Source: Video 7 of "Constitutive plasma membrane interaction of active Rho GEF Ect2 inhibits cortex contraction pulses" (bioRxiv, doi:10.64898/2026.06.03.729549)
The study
The authors express altered forms of Ect2, a protein that switches on the small GTPase Rho, in non-dividing human U2OS osteosarcoma cells, and film Rho activity and myosin near the surface attached to the glass.

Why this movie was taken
It compares three conditions, one per row. Top: EGFP alone (control). Middle: dN-Ect2, an EGFP-tagged active Ect2 without its N-terminal autoinhibitory region and nuclear localization signal. Bottom: dN-Ect2_dPBC, the same active form also lacking the C-terminal region with the polybasic cluster that binds the plasma membrane. Left column, grey: EGFP or the EGFP-tagged construct. Right column, false colour (dark blue low, yellow high): the Rho activity sensor (mCherry-Rhotekin RBD) in the same cell; it moves to the plasma membrane when it binds active Rho. TIRF microscopy, which shows mainly the layer next to the glass. 3 frames per min, printed clock 00:00 to 19:40 min:sec. Scale bar 20 µm.

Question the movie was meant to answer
How does the Rho sensor signal behave over time and space in each condition, and how does it compare with the signal in the left column?

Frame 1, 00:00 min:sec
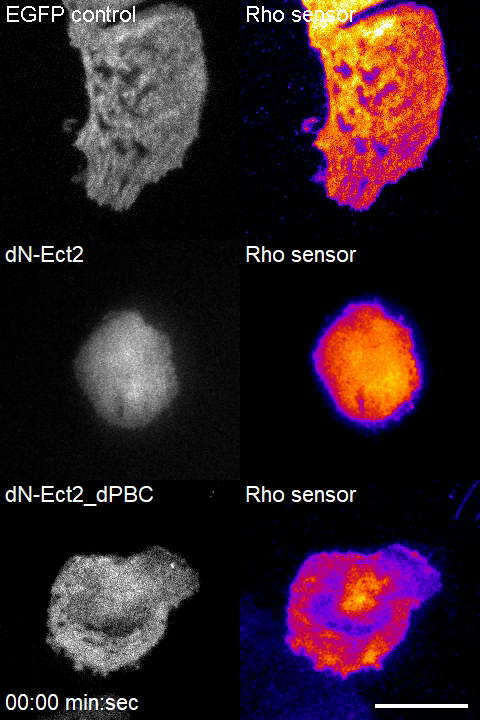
The system is the Rho switch at the adherent cortex. Ect2 loads Rho with GTP at the plasma membrane, and active Rho then drives actin assembly and, through ROCK, myosin II contraction. In full-length Ect2 the N-terminal region restrains this activity, and the nuclear localization signal keeps most of the protein in the interphase nucleus. dN-Ect2 escapes both controls; removing the polybasic region as well asks whether an unrestrained exchange factor must also bind membrane to shape Rho activity.

The control cell is well spread, and the same gaps appear in EGFP and the Rho sensor. Since EGFP has no Rho affinity, much of this pattern probably reflects cytoplasm thickness and closeness to the glass rather than Rho activity. The dN-Ect2 cell has a compact, rounded footprint about 22–25 µm across, with construct and sensor broadly filling it. This would fit strong Rho-driven contraction, though poor spreading from another cause is possible. The dN-Ect2_dPBC cell is more spread, with a protruding lobe; its sensor is uneven, strongest near the centre and in patches toward the margin, and its construct partly shares that pattern.

One frame cannot separate fixed structure from changing Rho activity, and sensor levels between rows depend on expression and display scaling.

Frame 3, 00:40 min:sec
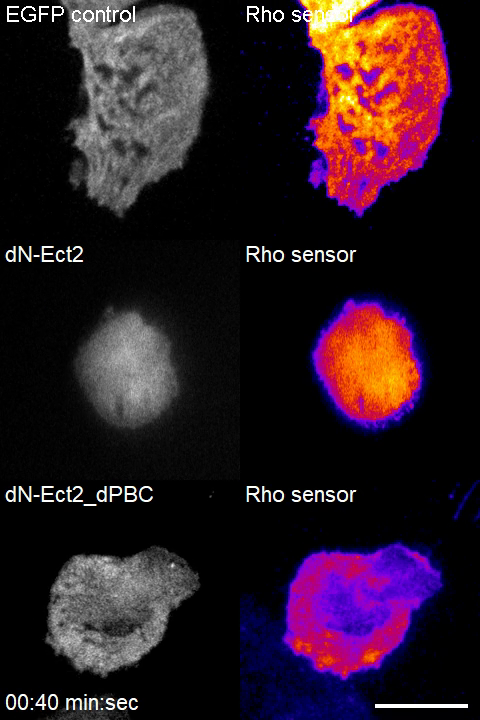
Rho activity in the dN-Ect2_dPBC cell switches off locally: the strong central sensor patch holds through 00:20 and is almost gone by 00:40, while the cell outline barely moves and patches near the margin persist, one of them brightening slightly. The central patch was therefore a transient Rho state, not fixed structure. Loss within about 20 s fits GAP-driven GTP hydrolysis releasing the sensor from the membrane. In other work on U2OS cells, fast Rho self-amplification is ended by slower negative feedback, in which myosin II inhibits exchange factors of the Dbl family; the GAP Myo9b is scarce in these cells and judged a minor brake (PMC7710677). A similar delayed brake is plausible here. The construct dims less sharply at the same place, so some local lifting of the membrane from the glass, or some loss of the exchange factor, may contribute.

The dN-Ect2 cell keeps its broad, high sensor signal with no comparable pulse, only a small bulge at its edge. The control cell keeps the same gaps in both channels; it remodels small edge protrusions, and its sensor shifts only slightly.

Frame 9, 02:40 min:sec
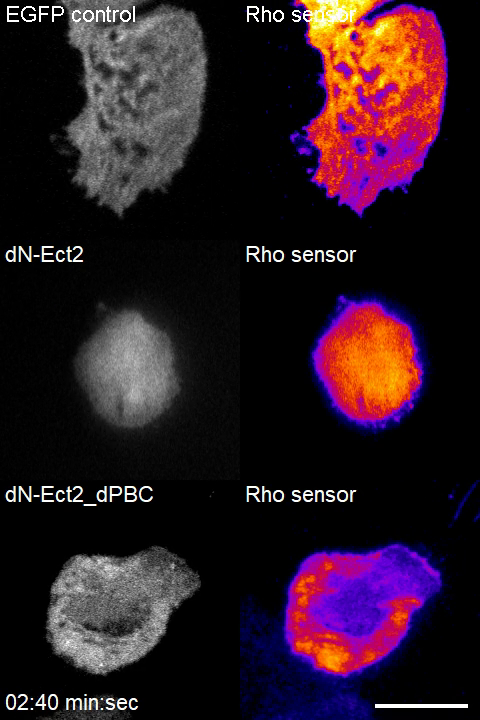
Rho in the dN-Ect2_dPBC cell switches on again, so the central adherent cortex is excitable and recovers between pulses. This area is quiet at 01:00, faintly active at 01:20, strongly active at 01:40–02:00 and largely off by 02:20, about 100 s after the first central pulse was seen. Patches along the opposite margin begin to rise while the centre is on but peak only as it goes quiet, at 02:40, so different cortical regions fire out of step. Rapid Rho self-amplification followed by slower inhibition would explain this; in other work, active RhoA binding to Ect2's PH domain stimulates exchange, a possible feedback here.

The construct also dims centrally by 02:40, though less sharply than the sensor. This could be loss of weakly bound Ect2 or the membrane lifting from the glass, but the sensor's fast rise and fall favours real Rho switching.

The dN-Ect2 cell stays broadly high without pulses. The control cell has modest Rho dynamics of its own: by 02:20 its sensor rises by about a fifth in the interior above the gaps and falls below them, without a matching EGFP change, probably through endogenous exchange factors. It also briefly extends and withdraws a thin edge protrusion.

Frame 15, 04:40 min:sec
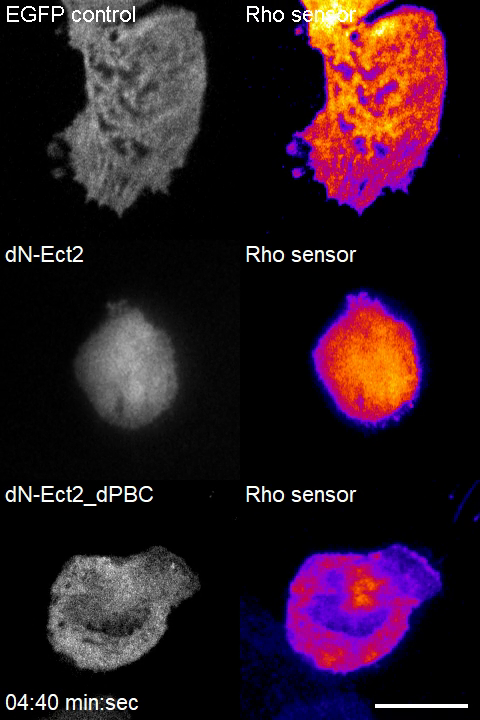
The central cortex of the dN-Ect2_dPBC cell now behaves like a repeating Rho oscillator. Rho is quiet at 02:40, on by 03:00, strongest at 03:20 and nearly off by 03:40. After a quiet 04:00, a small focus reignites at 04:20 and spreads by 04:40. Pulses recur in nearly the same place roughly every 80–100 s, which suggests a local refractory period set by slow inhibition. The marginal patches outlast the centre's shut-off, then weaken by 04:40, so the regions remain out of step.

The construct also brightens centrally when Rho is on and dims when it is off, in the same frames as the sensor but more broadly and weakly. Active Rho may draw Ect2 to the cortex through its PH domain even without the polybasic region, or the membrane may move closer to the glass. A crescent beside the pulsing area stays low in both channels, probably because membrane there is lifted.

The dN-Ect2 cell still keeps broad, steady Rho signal while its edge bulge enlarges. The control cell's sensor flares between the gaps and the convex edge at 03:40 and below the gaps by 04:40, each time without a matching EGFP rise, so endogenous Rho activity continues to move about while small protrusions remodel at the edge.

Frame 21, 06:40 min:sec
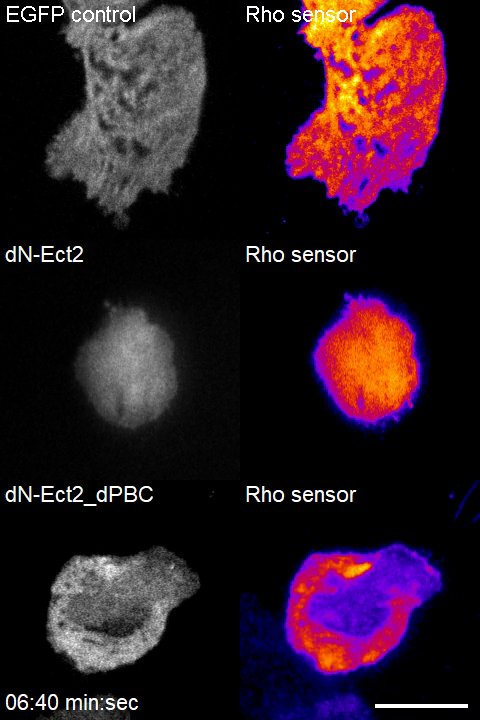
Rho activity in the dN-Ect2_dPBC cell now appears to travel: the pulse starts centrally, then shifts to the margin near the lobe. The central pulse is largely off by 05:00, a weaker patch lies near that margin at 05:20, and the area is quiet by 05:40. The centre reignites at 06:00, about 80 s after the last pulse; by 06:20 the active zone lies a few micrometres outward, and by 06:40 the centre is off while the margin stays strong. Active Rho probably triggers neighbouring cortex while inhibition builds behind it, though regions firing with a fixed delay could look similar at 20 s sampling.

The construct also brightens at that margin and around the rim by 06:40 and dims centrally, supporting Rho-linked recruitment without the polybasic region, although membrane closeness could contribute.

The dN-Ect2 cell stays broadly high as its edge bulge shrinks. The control cell fills in a ragged edge protrusion, and its sensor rises modestly near the gaps.

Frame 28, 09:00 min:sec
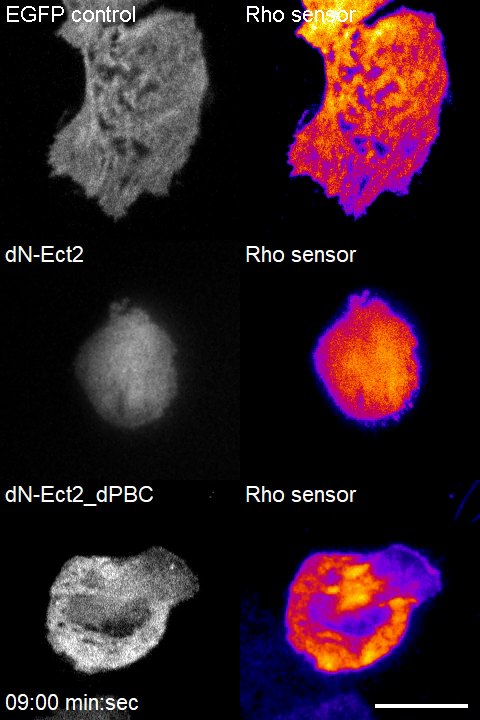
Central Rho activity in the dN-Ect2_dPBC cell keeps cycling, now at 80–100 s: it is quiet at 07:00, active at 07:20, off by 08:00, then reignites at 08:40 and is strong at 09:00. The margin beside the lobe no longer alternates with it. That margin fires together with the centre at 07:20 and stays active through 09:00, so a simple outward wave from the centre is less certain. A new zone ignites on the other side, at the base of the lobe, at 08:20–08:40, and by 09:00 it extends along the rim toward the opposite margin. Active Rho is probably recruiting neighbouring cortex along the rim.

The construct has been building up along the opposite margin since about 06:00, more than two minutes before the sensor surges there, so accumulating Ect2 may prime the rim. At the centre it rises in step with the sensor, more weakly and diffusely.

The control cell's sensor flares along the concave edge at 08:00, shifts along it by 08:20 and fades by 09:00, without a matching EGFP rise; this is its clearest Rho flare so far. The neighbouring edge withdraws slightly, leaving thin remnants, as Rho-driven contraction could cause.

The dN-Ect2 cell remains broadly high, with only small buds growing at its edge.

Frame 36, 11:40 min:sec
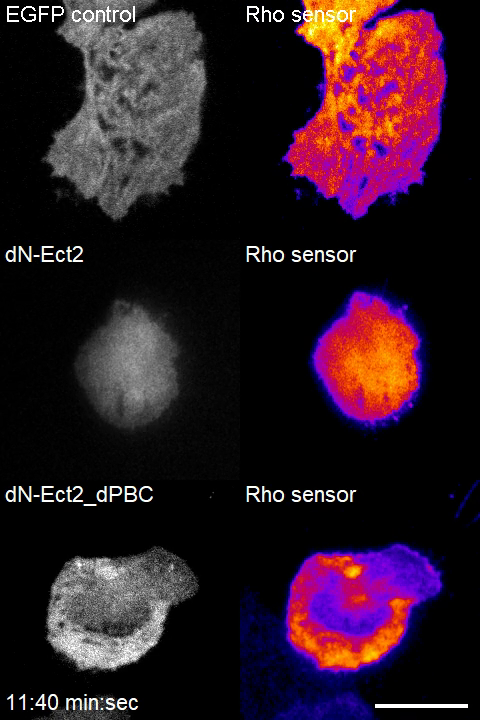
Rho in the dN-Ect2_dPBC cell sweeps along the rim as a broad marginal wave. Activity that began at the lobe base strengthens along the adjoining margin, peaks at the margin opposite the lobe at 09:40–10:00 and reaches the side away from the lobe by about 10:20. It then declines but leaves a continuous active band, including the focus at the lobe base. The construct stays high along the same margin while the sensor falls by more than a quarter from its peak by 11:40. Loss of Ect2 therefore does not explain the decline, and slower inhibition acting on Rho is a likelier brake.

The centre keeps its own rhythm of 80–100 s: it falls to streaks by 09:20, is quiet at 09:40–10:00, fires again at 10:20–10:40, is off at 11:00–11:20 and returns at 11:40. These pulses are weaker and more streaked than the one at 09:00 but cover about as much cortex as those at 04:40–07:20. Fast central pulses and a slower marginal wave thus coexist in one cell.

The control cell's sensor flares between the gaps and the convex edge at 09:20–09:40 and then subsides without a matching EGFP change, supporting endogenous Rho activity here too.

The dN-Ect2 cell stays broadly high; only its edge buds remodel. Sustained exchange there may override the inhibition that ends pulses.

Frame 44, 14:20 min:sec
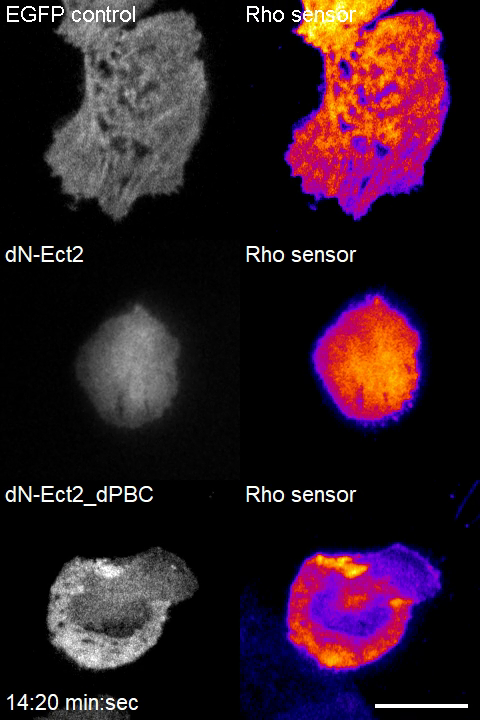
Central Rho in the dN-Ect2_dPBC cell keeps firing roughly every 60–80 s but now more weakly. Streaks are active at 12:00, off by 12:40, faintly active at 13:00–13:20, off at 13:40 and returning by 14:20. The 13:00–13:20 pulse covers only about a third of the area of the one at 12:00. Meanwhile the upper margin beside the lobe strengthens steadily, the lobe-base focus persists, and the rest of the rim declines slowly. The same cell therefore holds pulsing and longer-lived Rho zones, probably because local exchange and inhibition are balanced differently.

The construct is bright in a patch at this upper margin but does not increase as the sensor climbs, and along the outermost rim it fades slightly. More Ect2 close to the glass therefore does not account for the rise; retained active Rho or weaker local inhibition could.

In the control cell, the sensor flares among the gaps at 12:20–12:40, subsides by 13:00 and is slightly raised toward the concave edge by 13:40–14:00, without a matching EGFP change. This again supports endogenous Rho activity.

The dN-Ect2 cell stays broadly high; its edge bud narrows to a point, but Rho does not pulse.

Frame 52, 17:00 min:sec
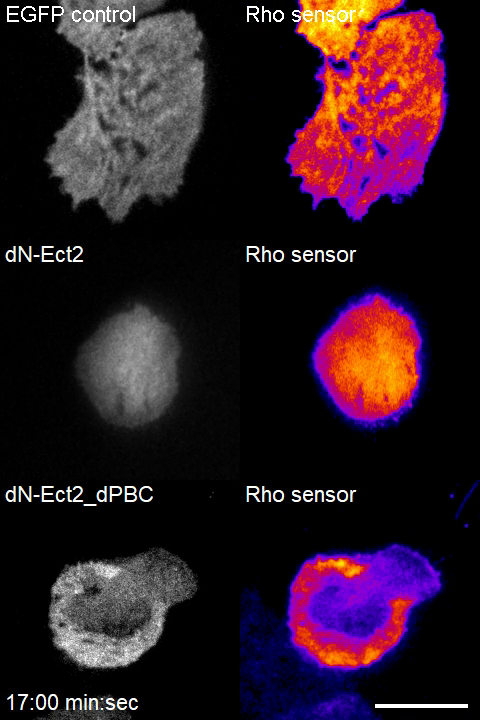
Rho in the dN-Ect2_dPBC cell is held longest in the marginal band, while the centre still pulses briefly. The central streak fades after 14:40, is quiet at 15:00–15:20, returns on the lobe side at 15:40–16:00 and is off again by 16:20–17:00, so the last interval is about 100 s. The upper patch beside the lobe peaks at 14:40 and then weakens, and the band below the lobe base stays active at a lower level.

Sensor and construct no longer match everywhere along the margin. The construct stays enriched along the lower band, but at the outer rim of the upper patch it falls by about a third while the sensor remains among the strongest in the cell. Local Ect2 level alone therefore does not set where Rho persists. A small gap that appears near the upper patch by 15:40–16:00 deepens in both channels, so it is probably local membrane lifting.

The control cell's sensor falls by about a fifth below the gaps by 15:00–16:20 and partly recovers by 17:00, while EGFP stays level: a quiet phase of endogenous Rho activity. A gap also opens beside its concave edge in both channels, so that is lifting or thinning of the cell rather than Rho change. Its lower edge pulls back between short spikes.

The dN-Ect2 cell stays broadly high without pulsing; its pointed bud blunts.

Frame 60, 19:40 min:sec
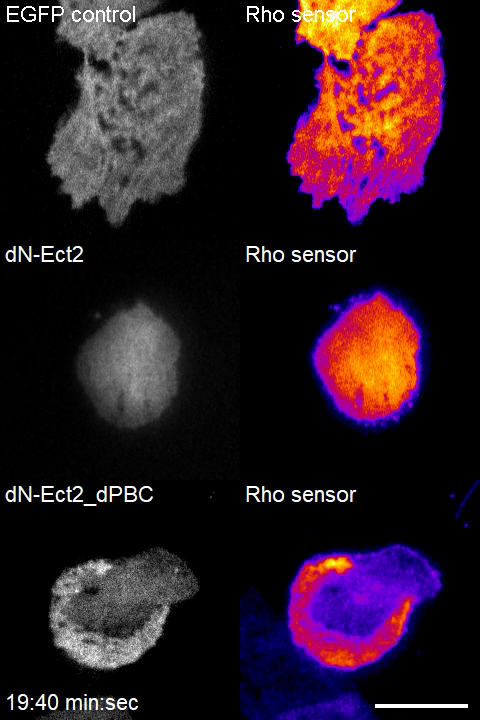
Rho in the dN-Ect2_dPBC cell ends the movie in the same divided state: a long-lived margin around a centre that still fires occasionally. An arc of activity reaches inward from the upper patch at 17:20, about 80 s after the previous pulse, and is off by 18:00. The centre then stays quiet until a weaker streak at 19:20, which fades by 19:40. That single gap of about 120 s could mean slower recovery or one missed firing. The active band at the lobe base thins. The upper patch is again the strongest Rho site, although little construct remains at its outer rim; the lower band holds more construct but less sensor. Persistent Rho therefore does not simply follow Ect2 supply.

Endogenous Rho activity probably rises in the control cell, where the sensor strengthens among the gaps from 18:40 to 19:40 without a matching EGFP rise.

The dN-Ect2 cell never pulses: its sensor varies by only about 2% around a slow trend, against about 7% in the control, while its construct dims gradually, probably through bleaching. Only tiny membrane protrusions or fragments appear beside its edge. In these cells, losing the polybasic region therefore accompanies pulsatile, patterned Rho rather than loss of activity. Weaker membrane binding may let Ect2 join and leave the cortex with each pulse, whereas constantly bound Ect2 may suppress or saturate that feedback.

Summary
Ect2 loads Rho with GTP at the cortex, and active Rho drives actomyosin contraction until slower inhibition, probably involving myosin and GAPs, switches it off. Without the polybasic region, the balance between the two is visible. In the dN-Ect2_dPBC cell, central Rho was active at 00:00–00:20, nearly off by 00:40, and then fired again at about 02:00, 03:20, 04:40, 06:00, 07:20 and 09:00, and on at roughly 60–100 s intervals. From 08:20 a slower wave lit the rim, starting at the lobe base, peaking at the opposite margin at 09:40–10:00 and leaving a persistent marginal band. Central pulses became clearly weaker from about 13:00, and after 17:20 only one weak pulse followed, at 19:20.

The dN-Ect2 cell stayed compact with broad, steady sensor signal; only small edge buds changed. This fits sustained exchange overriding inhibition, or constantly bound Ect2 suppressing the feedback that makes pulses, though the cell was already compact when filming began. The control cell stayed spread, remodelled its edge and showed modest, moving sensor flares from early on, probably from endogenous exchange factors.

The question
The movie answers this partly. In the control cell, the sensor largely shares EGFP's static pattern, with modest local flares unmatched by EGFP (02:20, 08:00–08:20, 09:20, 12:40). In the dN-Ect2 cell, the sensor is broad and steady from 00:00 to 19:40, varying by about 2% around its trend against about 7% in the control; the construct is equally broad and dims slowly. In the dN-Ect2_dPBC cell, the central sensor pulses (on at 00:00 and 09:00, off at 02:40) and the construct rises and falls with it within a frame or so, but more weakly. At the margin the match is looser: construct builds up along the lower rim from about 06:00, before the sensor surge at 09:00–10:00, and outlasts it, while the upper patch keeps strong sensor as its outer rim loses construct (14:40–19:40). Each condition is one cell, cell thickness and membrane closeness affect both channels, and display scaling and expression prevent comparison of absolute Rho levels. Any central lag shorter than 20 s is unresolved.

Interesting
First, the protruding lobe of the dN-Ect2_dPBC cell contains construct, yet its sensor stays low throughout. Rac activity or local GAPs may exclude Rho there. The low signal is clear, the cause uncertain; a Rac sensor, a membrane marker and Rac inhibition would test it.

Second, one cell runs two Rho patterns: fast central pulses in step with the construct, and a slower marginal wave that is not. The centre suggests mutual recruitment of active Rho and Ect2, perhaps through the PH domain; at the margin, inhibition or retained active Rho probably matters more than local Ect2 level. I am confident of the two time courses, less so of their causes, since the membrane may move relative to the glass. A membrane marker, a PH mutant that cannot bind Rho, and myosin inhibition would separate feedback, inhibition and membrane contact.

Third, the control cell's flares may be endogenous Rho pulses, sometimes near an edge that then withdraws (08:00–09:00). My confidence is moderate for the flares and low for the link to retraction. A sensor mutant unable to bind Rho, Rho inhibition, and faster imaging with myosin would test this.

